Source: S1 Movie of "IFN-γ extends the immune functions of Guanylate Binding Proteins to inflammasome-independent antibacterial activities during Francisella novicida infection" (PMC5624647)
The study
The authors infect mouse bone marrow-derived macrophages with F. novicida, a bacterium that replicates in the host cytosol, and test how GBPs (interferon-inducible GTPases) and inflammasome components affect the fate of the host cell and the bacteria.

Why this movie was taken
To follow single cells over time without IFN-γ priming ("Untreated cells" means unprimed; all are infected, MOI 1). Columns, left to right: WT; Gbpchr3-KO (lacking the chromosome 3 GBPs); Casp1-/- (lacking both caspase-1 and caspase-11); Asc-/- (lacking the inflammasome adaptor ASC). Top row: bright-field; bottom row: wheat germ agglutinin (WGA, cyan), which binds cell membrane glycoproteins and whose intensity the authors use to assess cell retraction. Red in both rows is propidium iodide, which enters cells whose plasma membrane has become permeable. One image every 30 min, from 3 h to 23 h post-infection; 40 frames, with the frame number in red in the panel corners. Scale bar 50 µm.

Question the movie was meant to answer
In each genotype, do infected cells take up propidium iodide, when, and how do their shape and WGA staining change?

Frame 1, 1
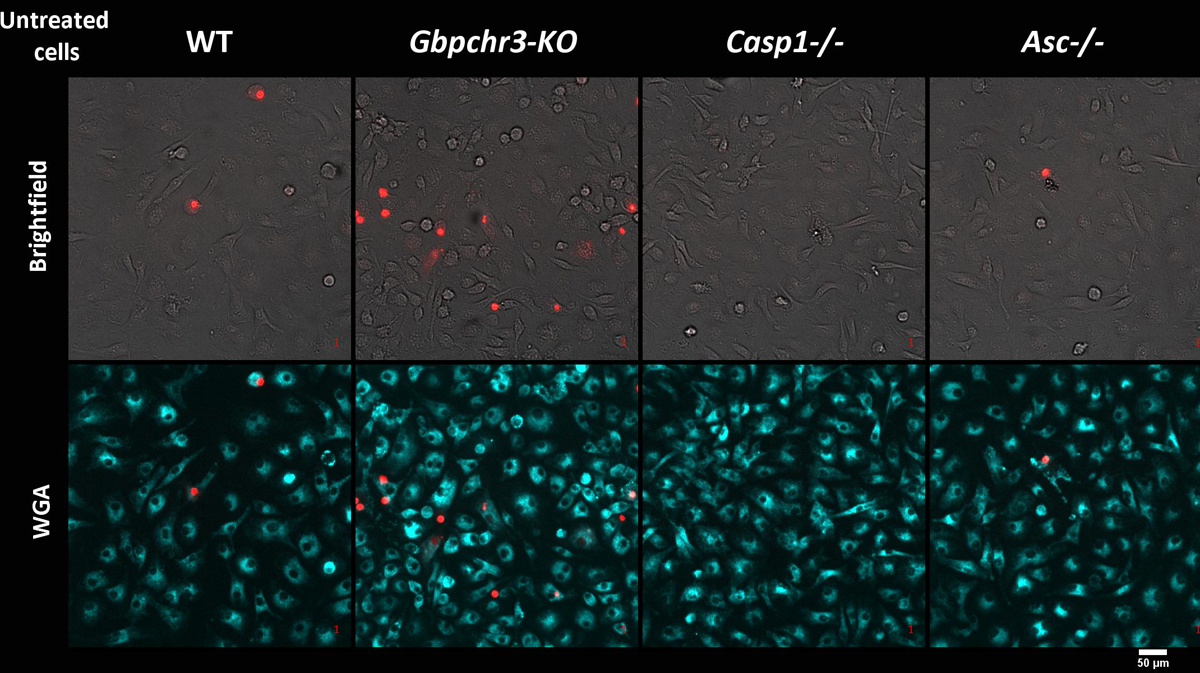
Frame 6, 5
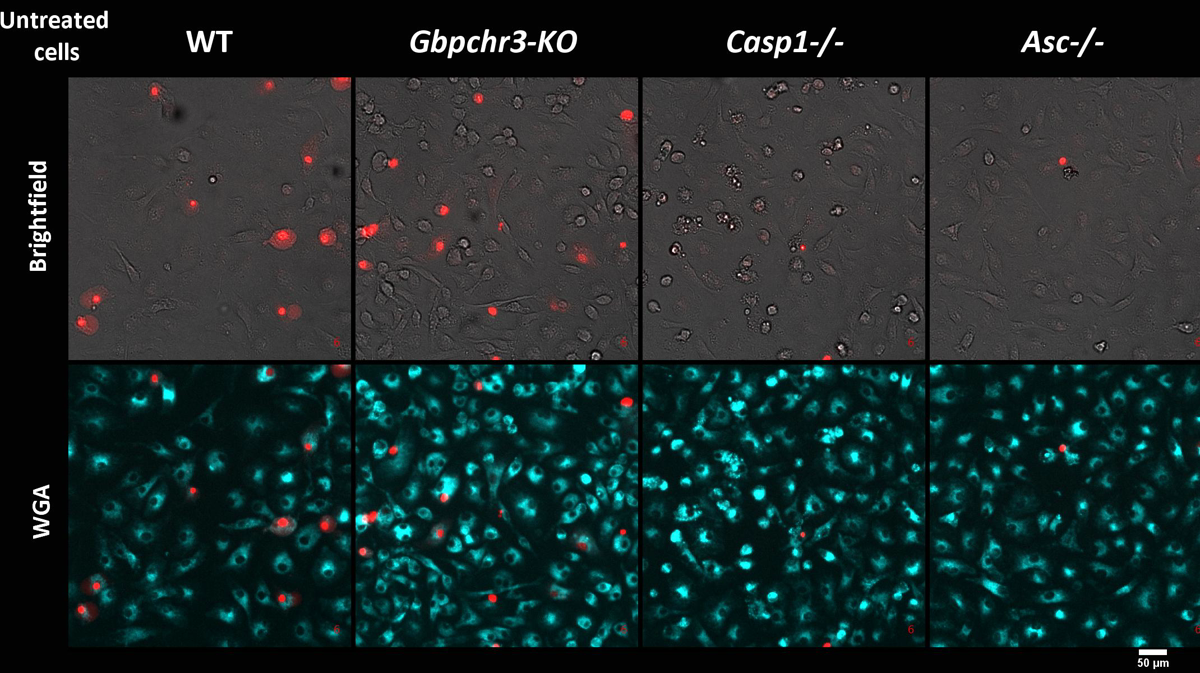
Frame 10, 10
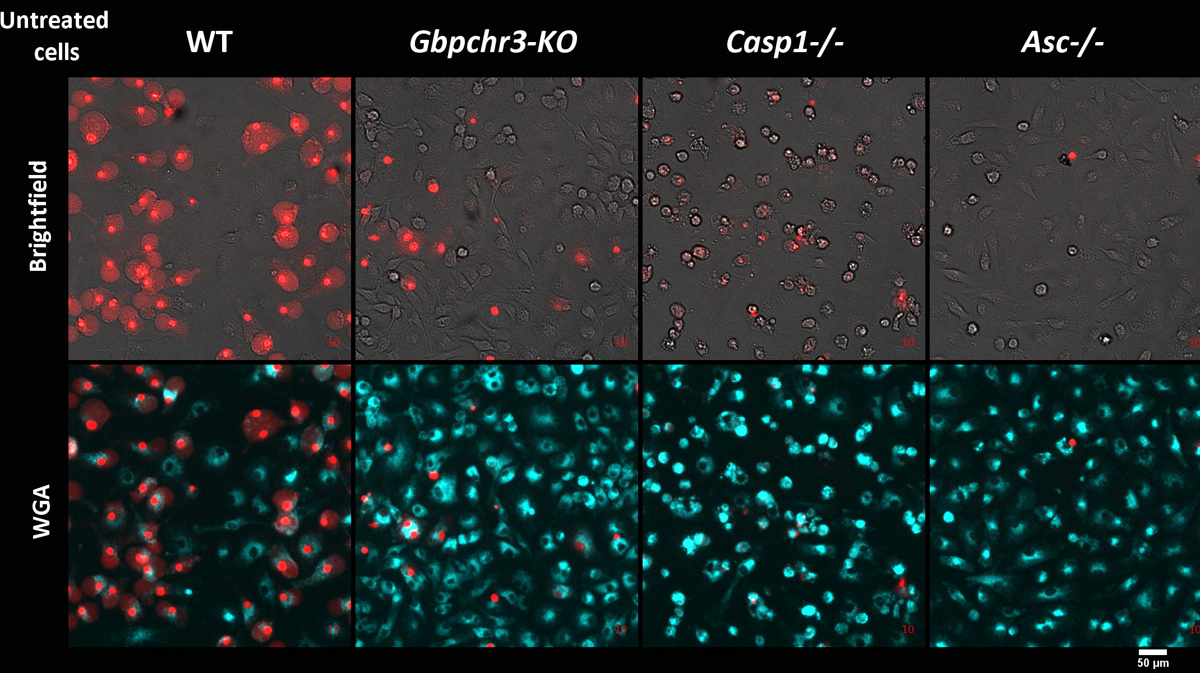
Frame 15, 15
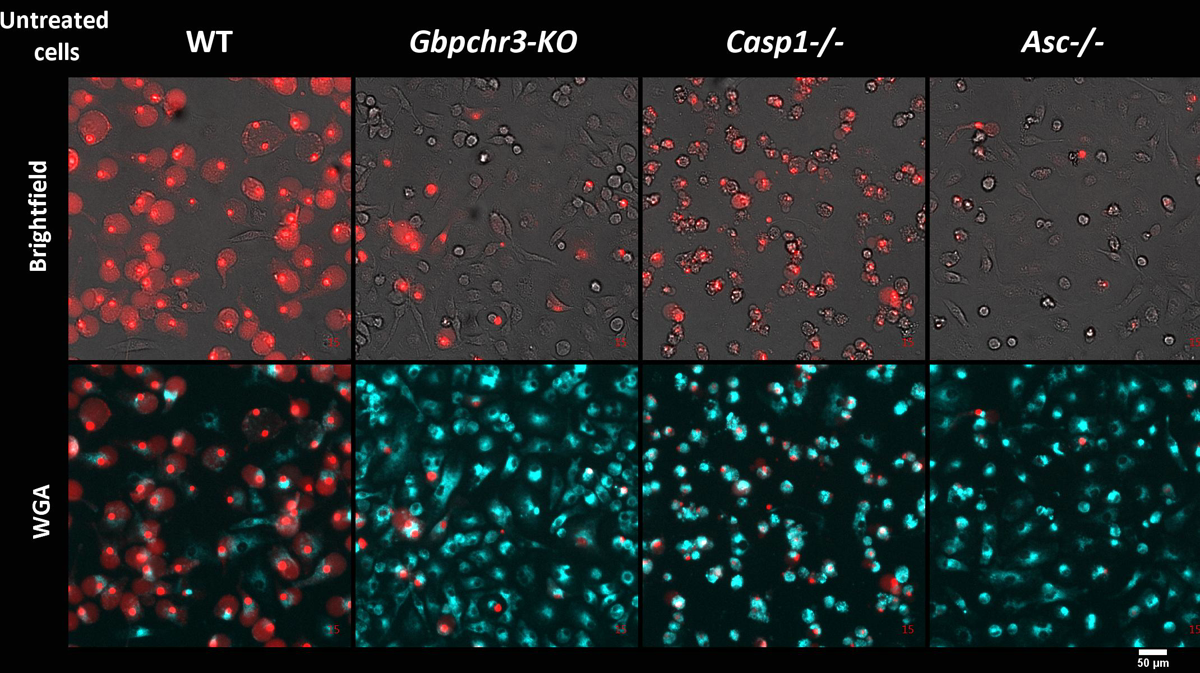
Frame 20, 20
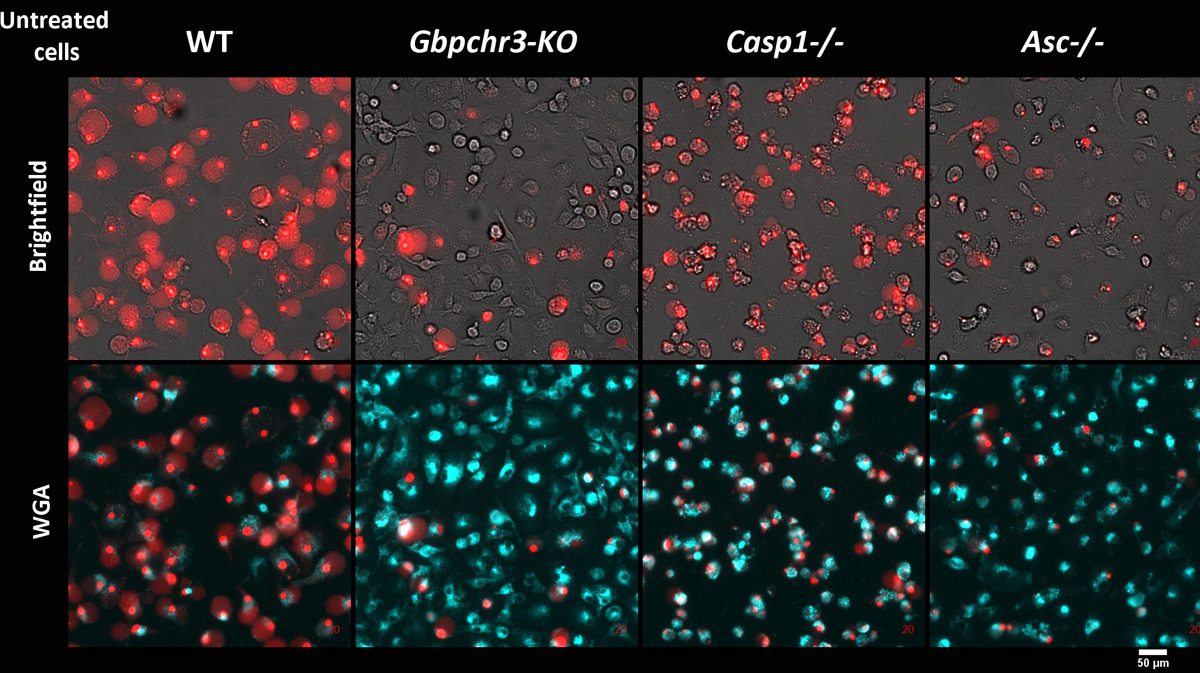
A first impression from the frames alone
A pyroptotic balloon abruptly loses its cytoplasmic propidium hours after becoming permeable, while its nuclei stay bright. Seen: this macrophage swells and fills diffusely with propidium by about frame 8 and stays filled through frame 12. It dims at frame 13, and by frame 14 it is an almost clear, speckled outline with two bright nuclei. Neighbouring corpses keep diffuse stain over the same frames, so uniform bleaching or a change in dye level does not explain it. Established: gasdermin pores and final plasma membrane rupture are separable steps, and in other work rupture depends on NINJ1. Inference: the first step may be pore opening, with dye binding trapped RNA, and the second a delayed rupture of the balloon that releases RNA-protein complexes. The gradual fading of WT corpses in the notes could then be many asynchronous single-cell steps rather than slow decay. The outline that persists is a caution: local RNA digestion could look the same.

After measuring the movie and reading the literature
Dead swollen macrophages lose cytoplasmic dye one by one
Hours after infected macrophages swell and take up a nucleic-acid dye, 63 of 65 traced dead-cell regions lost it from the cytoplasm, each at its own time and usually over hours, while in most of them the nucleus stayed bright and the bright-field outline changed little.

The cause is untested: neither movie has a rupture block, an RNA dye or a cytosolic-protein reporter. What follows on mechanism is inference.

The first reader's cell is real. A very large binucleate WT macrophage becomes permeable at frame 8, holds propidium iodide (PI) to frame 12, then falls from 78 to 46, 31, 26 and 22 at frames 13-16 and settles at 17. Its nuclei remain at display saturation. The other WT corpses brighten meanwhile (63 to 74), so a global imaging change is excluded for this event.

It is one of many. Cytoplasmic PI falls by at least half in 41 of 43 traced WT regions here and 22 of 22 in the primed movie. Nuclei are still bright at 80% loss in 34 of 41 and 22 of 22. Half-loss ranges over frames 13-29 and does not track dye entry (Spearman 0.07), although entries are bunched, which limits that test.

'Abruptly' does not generalise. A simulated one-interval step gives a fall of 0.7-1.4 frames; only 3 of 41 and 0 of 22 corpses are that fast, and one of the three looks like movement. The median is 2.6 h, the same in isolated corpses. The reader was right about asynchrony, wrong about steps.

Delayed rupture is not excluded but is not favoured. Bright-field appearance across the loss stays similar in 54 of 63 regions and changes markedly in 5; it is slightly less stable during loss than afterwards in 38 of 54 pairs. The two large balloons measured keep their area after clearing, and their loss shows no edge front. Published soluble proteins leave pyroptotic macrophages from 4-5 min after permeabilisation, and sustained ballooning is linked to blocked rupture. I prefer late digestion or disassembly of cytoplasmic RNA in already leaky corpses; the paper's Triton control, which peaks and falls in bulk, is compatible. Slow leakage of ribosomes cannot be separated from this.

The loss is not confined to WT: 13 of 43 and 6 of 16 Casp1-/- regions, and some in the other knockouts, end below half maximum, with cruder masks and shorter follow-up. I withdraw any contrast with apoptotic corpses.

The source paper plots the bulk decline (Fig 2A, S2B, S3A, S6A) without, in what I read, separating cytoplasm from nucleus. The nearest paper, PMC5682879, separates death from lysis within minutes; the hours-late loss is what remains. The practical point is that falling PI in WT wells need not mean fewer dead cells. Imaging RNA, DNA and protein reporters together, with RNase inhibitor, glycine or Ninj1 loss, would decide.

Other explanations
1. Delayed plasma-membrane rupture (NINJ1 type) releasing RNA-protein complexes, about 20%. For: asynchronous sharp onsets, 3/41 step-like falls, 5/63 marked outline changes. Against: 60/63 fall over longer than a 30-min step; no collapse in the two balloons measured; 54/63 outlines similar; soluble cytosol usually leaves in minutes; sustained ballooning is linked to blocked rupture. A small tear in a standing shell is not excluded. Knockout losses do not discriminate, since apoptotic corpses can also lyse.
2. Slow widening of pores so ribosomes or RNPs leak from an intact-looking shell, about 17%. Fits uniform, hours-long loss; no direct evidence, and not separable from digestion here.
3. Bleaching, dye depletion, focus or scaling: under 3% for the main effect. Late S1 fading, when bright nuclear area falls 3.0 to 1.4%, may include DNA loss or focus.
4. Overlap or movement: affects single traces (cell 42) but isolated corpses give the same fall time.

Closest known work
Nearest: PMC5682879 (opened). Same: single pyroptotic macrophages, permeability and loss of contents are separate steps. Differs: GFP/tdTomato lost from 4-5 min, slowed by glycine; no late loss of RNA-type dye in passages read.
PMC10611922 (opened): corpses keep organelles and shell while soluble proteins leave; 3 h course, cytosolic dye lost just before PI entry.
PMC6294780 (opened): single-cell order of events before rupture; cells contract after lysis.
PMC9754625 (opened): glycine or NINJ1 loss sustains ballooning.
Left as new: the hours-late, unsynchronised and gradual loss of cytoplasmic PI with nucleus and outline usually retained. I did not find it described, but search covered titles and abstracts only. PMC11695261 and PMC3633939 were seen in results, not opened.

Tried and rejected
Global dye or imaging change: rejected. Step-like loss as the rule: rejected, 3/41 and 0/22 against a simulated step. Overlap as the cause of slow falls: rejected. Neighbour spread: no positive distance dependence; the weak negative correlation (-0.09, p=0.01) uses non-independent pairs. Half-loss correlates weakly with peak brightness (0.35, p=0.026, uncorrected), and delay falls with later entry (-0.38), as expected if loss time is independent of entry. Edge front: none in two balloons. WT-only: my earlier statement that Casp1-/- shows no comparable clearing rested on area and is withdrawn; 13/43 and 6/16 traced regions do end below half. Puncta: 0.7 per corpse before, 1.07 at half-loss, 0.8 after in S1, not pursued. Area before clearing could not be measured by threshold because corpses merged.

